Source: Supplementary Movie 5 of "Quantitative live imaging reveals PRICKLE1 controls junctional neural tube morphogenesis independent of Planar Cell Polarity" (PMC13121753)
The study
The authors use live confocal imaging and cell tracking in transgenic quail embryos to follow the junctional zone, the region between primary and secondary neurulation, and test what the protein PRICKLE1 does there.

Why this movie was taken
It is part of the basic description of cell movement, with no knockdown or drug. Embryos carrying NLS-mCherry and membrane GFP were electroporated with H2B-miRFP670 to label scattered nuclei, which were tracked in 3D. Only the tracks are drawn, not the fluorescence; each line is the path of one nucleus. The view is a transverse plane: the inset marks dorsal (D) up and ventral (V) down, and labels mark medial (centre) and lateral (both sides). Colour gives displacement, blue 0 µm to red 20 µm; the label says only "Displ", probably along the dorsoventral axis. The printed clock runs from 0 to 180 min. Scale bar 50 µm.

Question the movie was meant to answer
How do cells move along the dorsoventral axis, and does this depend on their mediolateral position?

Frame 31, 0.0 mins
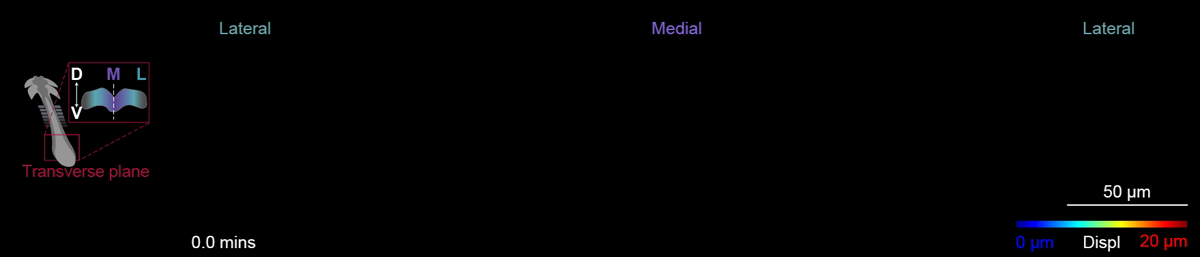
The junctional zone lies near the tail end of the quail embryo, where two ways of making a neural tube meet. Further forward, in primary neurulation, the epithelial neural plate bends, its folds rise and they fuse; further back, in secondary neurulation, tail bud mesenchyme condenses into a cord that then hollows out. Earlier work in chick found that the zone between combines both: the dorsal epithelium folds while some cells lose their epithelial organisation and ingress ventrally, and reducing PRICKLE1, a planar cell polarity protein, disrupted the process.

This unperturbed embryo provides the baseline. The inset shows a sheet with a midline dip and raised sides, so medial and lateral cells may move differently. Ingression would probably carry medial nuclei steadily ventrally, whereas folding would shift neighbouring nuclei together. Nuclei can also travel within an elongated epithelial cell as it cycles (interkinetic migration), so a displaced nucleus does not by itself prove that its cell left the epithelium.

At 0 min no nucleus has yet built up a path, so the field is empty even though the tissue is full of cells. This frame therefore sets the starting point for displacement and says nothing yet about movement.

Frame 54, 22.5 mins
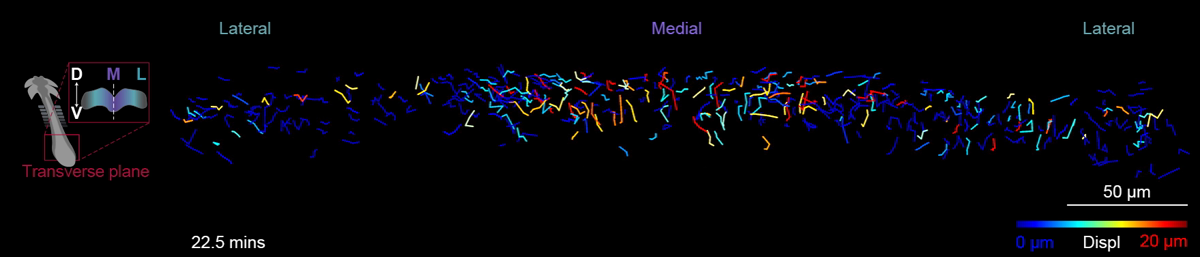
Nuclei on both sides of the junctional zone are already converging on the midline, while those near the midline also sink. Among paths clear enough to follow, about nine in ten lateral nuclei move medially, at roughly 14 µm/h on either side. Because the two sides move in opposite directions, drift of the whole embryo cannot explain this. Within about 50 µm of the midline, nuclei sink at roughly 11 µm/h on average, against 3-5 µm/h laterally; one descends about 11 µm within 15 min.

Some tracks carry high values at 7.5 min, when their paths are only a few micrometres long, and keep them as they lengthen, so the value probably summarises each whole track. High values cluster medially. Fast descent fits early ingression, but in the zebrafish retina nuclei inside intact epithelial cells also make brief basal runs of about 18 µm, usually soon after division (PMC2791877). A few medial nuclei turn dorsally, so the tissue is not simply sinking as one sheet.

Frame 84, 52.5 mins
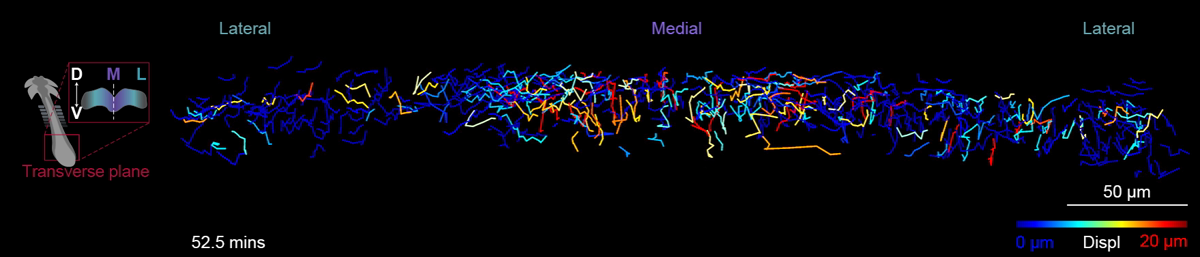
Lateral nuclei keep streaming toward the midline, at roughly 9-13 µm/h, but average ventral movement slows everywhere. Medial nuclei now sink only about 2 µm/h on average, because descents are offset by nuclei that drift sideways or turn back dorsally. One medial nucleus still drops about 8 µm between 37.5 and 45 min, then moves little by 52.5 min, as a cell body slipping out of the epithelium might, although its cell could still span the sheet.

On one side, most lateral nuclei shift dorsally together by about 3 µm; on the other the shift is under 1 µm. This could be slight lifting of the tissue, but in the last 7.5 min medial nuclei also shift dorsally, so movement of the whole sample may contribute.

Near the ventral edge, another nucleus runs roughly 30 µm laterally, over 20 µm of it by 37.5 min, against the general stream. Its cell is probably loosely attached, unless two nuclei were joined in tracking. Its displacement value is smaller than that sideways path, which supports reading the value as dorsoventral. Most lateral nuclei have low values, though a few descend steeply.

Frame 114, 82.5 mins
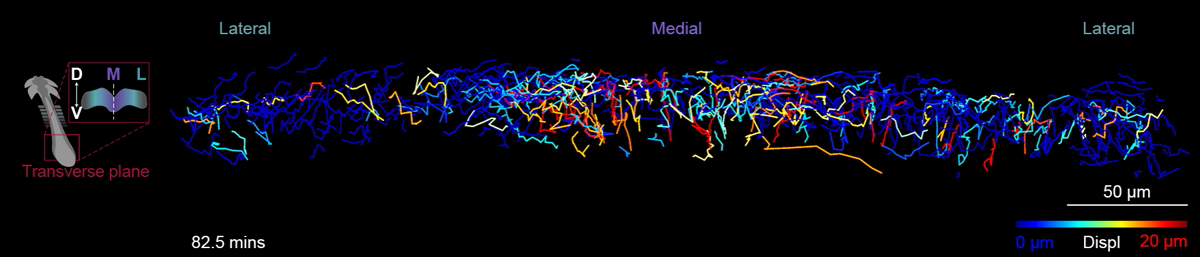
Medial nuclei resume sinking, at about 6 µm/h on average, while both sides continue to supply nuclei toward the midline at roughly 7-9 µm/h. Descent can be steady as well as sudden: one medial nucleus sinks about 10 µm between 60 and 82.5 min, moving ventrally at every time point. Near the dorsal surface, another drops about 5 µm between 67.5 and 75 min, then shifts sideways by about 6 µm. Deeper, one that had already descended moves about 5 µm sideways by 67.5 min without returning dorsally, as an ingressed cell would, although a nucleus held low in an intact epithelial cell is not excluded. One deep nucleus instead turns back dorsally by 4-5 µm, so reaching the ventral side is not always final.

The nucleus at the ventral edge goes about 17 µm further laterally and 8 µm ventrally. Its path ends at 75 min, which may mean it was lost from tracking rather than that it stopped. It travelled near 50 µm sideways but only about 15 µm ventrally, and its value is close to the latter, strengthening the dorsoventral reading. The two sides show no shared dorsal rise.

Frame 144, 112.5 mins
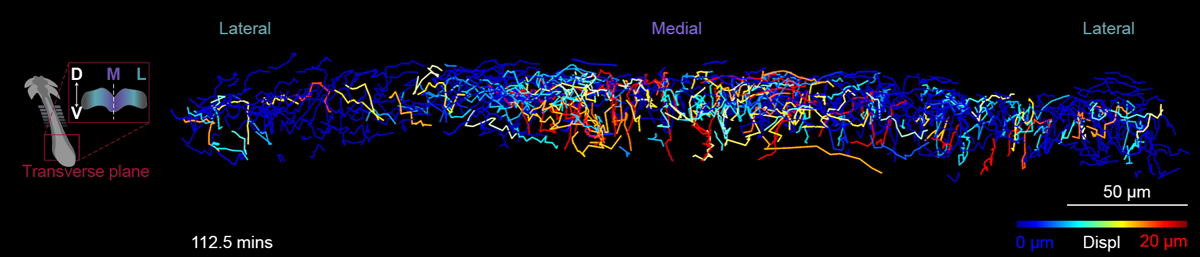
Medial nuclei are again sinking at about 11 µm/h on average, as ingression would produce, while lateral nuclei sink at only about 3 µm/h and keep moving toward the midline. One medial nucleus drops about 11 µm between 82.5 and 97.5 min; its path then ends, so whether it stayed deep is unknown. Almost on the midline, another sinks about 8 µm between 97.5 and 112.5 min. A lateral nucleus also sinks 6-7 µm by 97.5 min and stays near that depth, so descent is not exclusively medial.

Medial movement is not all downward. One high-displacement nucleus rises roughly 11 µm between 97.5 and 112.5 min, and another deep one turns dorsally by about 5 µm after 105 min. Interkinetic migration in cells still spanning the epithelium could explain these returns, so a high value does not mean that a nucleus moves ventrally throughout.

At the dorsal surface, a low-displacement nucleus travels about 15 µm toward the midline while barely descending. It is part of the general convergence, which could replenish the medial surface, though no cell is seen both arriving and then ingressing.

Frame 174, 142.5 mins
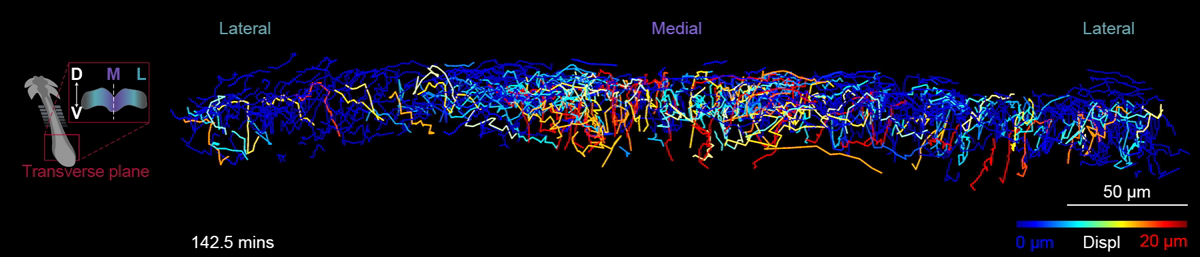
Medial nuclei keep sinking, at about 12 µm/h on average, against 1-2 µm/h for lateral nuclei, which continue inward at 8-10 µm/h. Averages hide reversals. Between the midline and one lateral region, a nucleus that had earlier climbed about 12 µm dorsally now drops about 12 µm while shifting some 6 µm toward the midline. Rising to the dorsal (apical) side and then returning fits interkinetic migration, perhaps around a division, although ingression after that rise is also possible. Its intermediate displacement suggests that the measure is net and hides such excursions.

The deep medial nucleus that had turned dorsally reverses again and falls about 12 µm by 135 min, when its path ends. Another medial nucleus sinks about 7 µm between 120 and 135 min, then turns back 2-3 µm.

Two high-displacement nuclei well toward one lateral side descend about 6 µm and 10 µm, reaching among the deepest levels and remaining deep at 142.5 min. Ventral movement is thus enriched medially, not confined there. The sides still show no sustained shared rise.

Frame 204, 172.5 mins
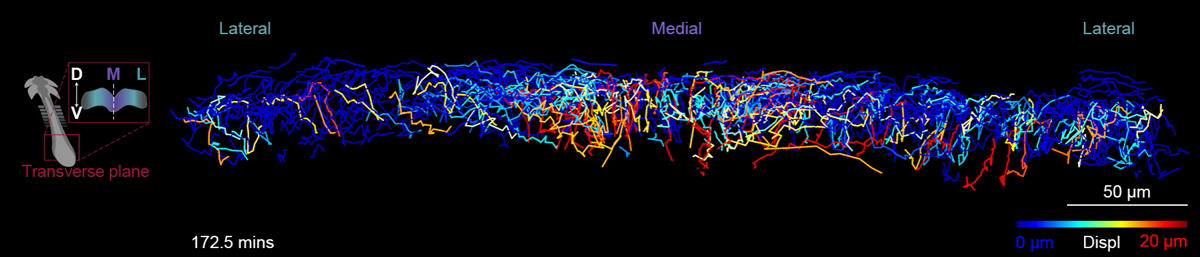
Lateral nuclei continue toward the midline at roughly 10-14 µm/h, and some of them now sink as well. Toward one lateral side, a nucleus whose path first appears here sinks about 16 µm between 142.5 and 165 min in successive steps, then moves sideways at that depth. On the opposite side, another sinks 5-6 µm by 157.5 min and stays low. Farther lateral, one already low in the tissue moves about 12 µm toward the midline by 172.5 min at nearly constant depth. Interkinetic migration runs along a cell's apicobasal axis, so it explains this sideways run poorly. The run is faster than the average convergence, so the cell may be migrating through the tissue as well as being carried inward, though the tracks cannot show whether it has detached.

The two deep lateral nuclei noted earlier remain low, one rising about 4 µm at 172.5 min, and near the midline one gains about 4-5 µm ventrally by 165 min. Such retention favours ingression over a full round trip. High displacement still clusters medially, so position seems to bias descent rather than permit or forbid it. Fewer paths are now growing than at the start, so averages are less certain.

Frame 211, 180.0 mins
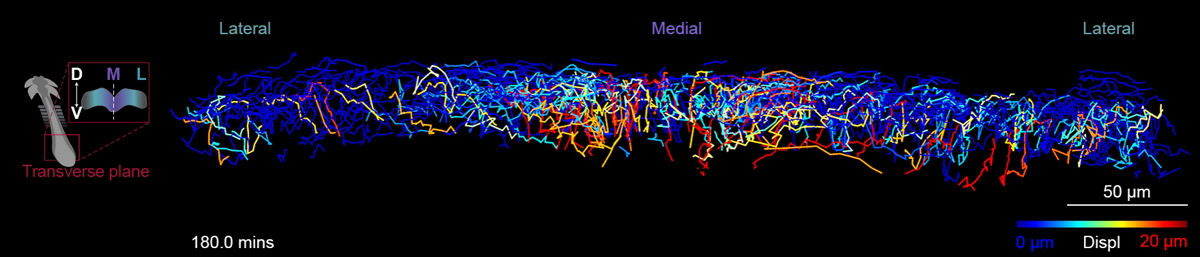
Individual nuclei still move ventrally and reverse in the last 7.5 min. A deep lateral nucleus whose path had run toward the midline and slightly dorsally turns and drops about 4 µm, drifting back laterally by 2-3 µm. A detached cell probing its surroundings could turn like this, but so could a nucleus shifting within a tilted epithelial cell. One of the deepest lateral nuclei, which had just risen about 4 µm, sinks again by a similar amount. At the dorsal surface, a low-displacement nucleus slides about 3 µm toward the midline without sinking.

After three hours, large displacements are clearly enriched medially: high values (above about 11 µm) mark roughly four in ten of the path fragments that start near the midline, but only about one in six elsewhere, so the bias is not just denser tracks. Both sides have also converged on the midline, without a sustained joint rise. The tissue therefore combines inward flow with mainly medial descent, probably because ingression is commoner near the midline. Tracks alone cannot separate ingression from interkinetic migration; that needs the membrane signal, showing whether a cell has lost its apical surface.

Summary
In the junctional zone of the quail embryo, nuclei converge on the midline from both sides while those near the midline sink. In paths clear enough to follow, lateral nuclei move medially at about 11 µm/h and sink little on average, whereas nuclei within about 50 µm of the midline sink at about 8 µm/h. By 22.5 min one medial nucleus had descended about 11 µm. Average descent slowed between 22.5 and 52.5 min, when nuclei on one side shifted dorsally together by about 3 µm, and then resumed. Single nuclei behaved irregularly: some sank steadily, some dropped 8 µm in 7.5 min, and some reversed, including one that rose about 11 µm between 97.5 and 112.5 min and another that climbed about 12 µm, then fell as far by 142.5 min. Such returns fit interkinetic migration in cells still spanning the epithelium. Scattered lateral nuclei also sank, and some stayed deep to the end. The lateral sides showed no sustained joint rise, so folding was not evident.

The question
Dorsoventral movement does depend on mediolateral position. High values (above about 11 µm) mark roughly four in ten path fragments near the midline but only about one in six elsewhere, so the bias is not just denser tracks. It is not absolute, because a few lateral nuclei descend far. The value probably measures net ventral displacement: high-value paths run mostly ventrally, and low-value nuclei can travel far sideways. The authors' opening title reads the pattern as ingression of medial cells. The tracks support net medial descent but cannot distinguish ingression from interkinetic migration; in zebrafish retina, nuclei in intact cells make brief basal runs of about 18 µm, usually soon after division (PMC2791877). Many paths end before 180 min and overlap in projection, so these averages come from fragments and do not follow every nucleus throughout.

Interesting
Convergence coupled to descent: nuclei flow in from both sides, faster dorsally (about 16 µm/h) than deep (about 9 µm/h), and sink mainly where the flows meet. Medial ingression may make room for, or even draw in, surface cells; alternatively convergence may crowd cells and push some down. The two movements are clear and the coupling is a guess. Blocking ingression and measuring surface flow would test it.

Sideways travel at depth: one ventral nucleus moved nearly 50 µm laterally by 75 min, against the stream, and another ran about 12 µm toward the midline by 172.5 min. The first may be a detached, migrating cell or a tracking error; the second may combine migration with general convergence. Membrane imaging and inspection of the raw nuclei would separate these.

Differing neighbours: high- and low-displacement nuclei intermingle medially. Ingression may be a cell-by-cell choice, perhaps tied to cell-cycle phase or loss of apical attachment. The mixing is visible, though projection may exaggerate it. Relating each descent to apical area, division and an epithelial-mesenchymal transition marker could test this.

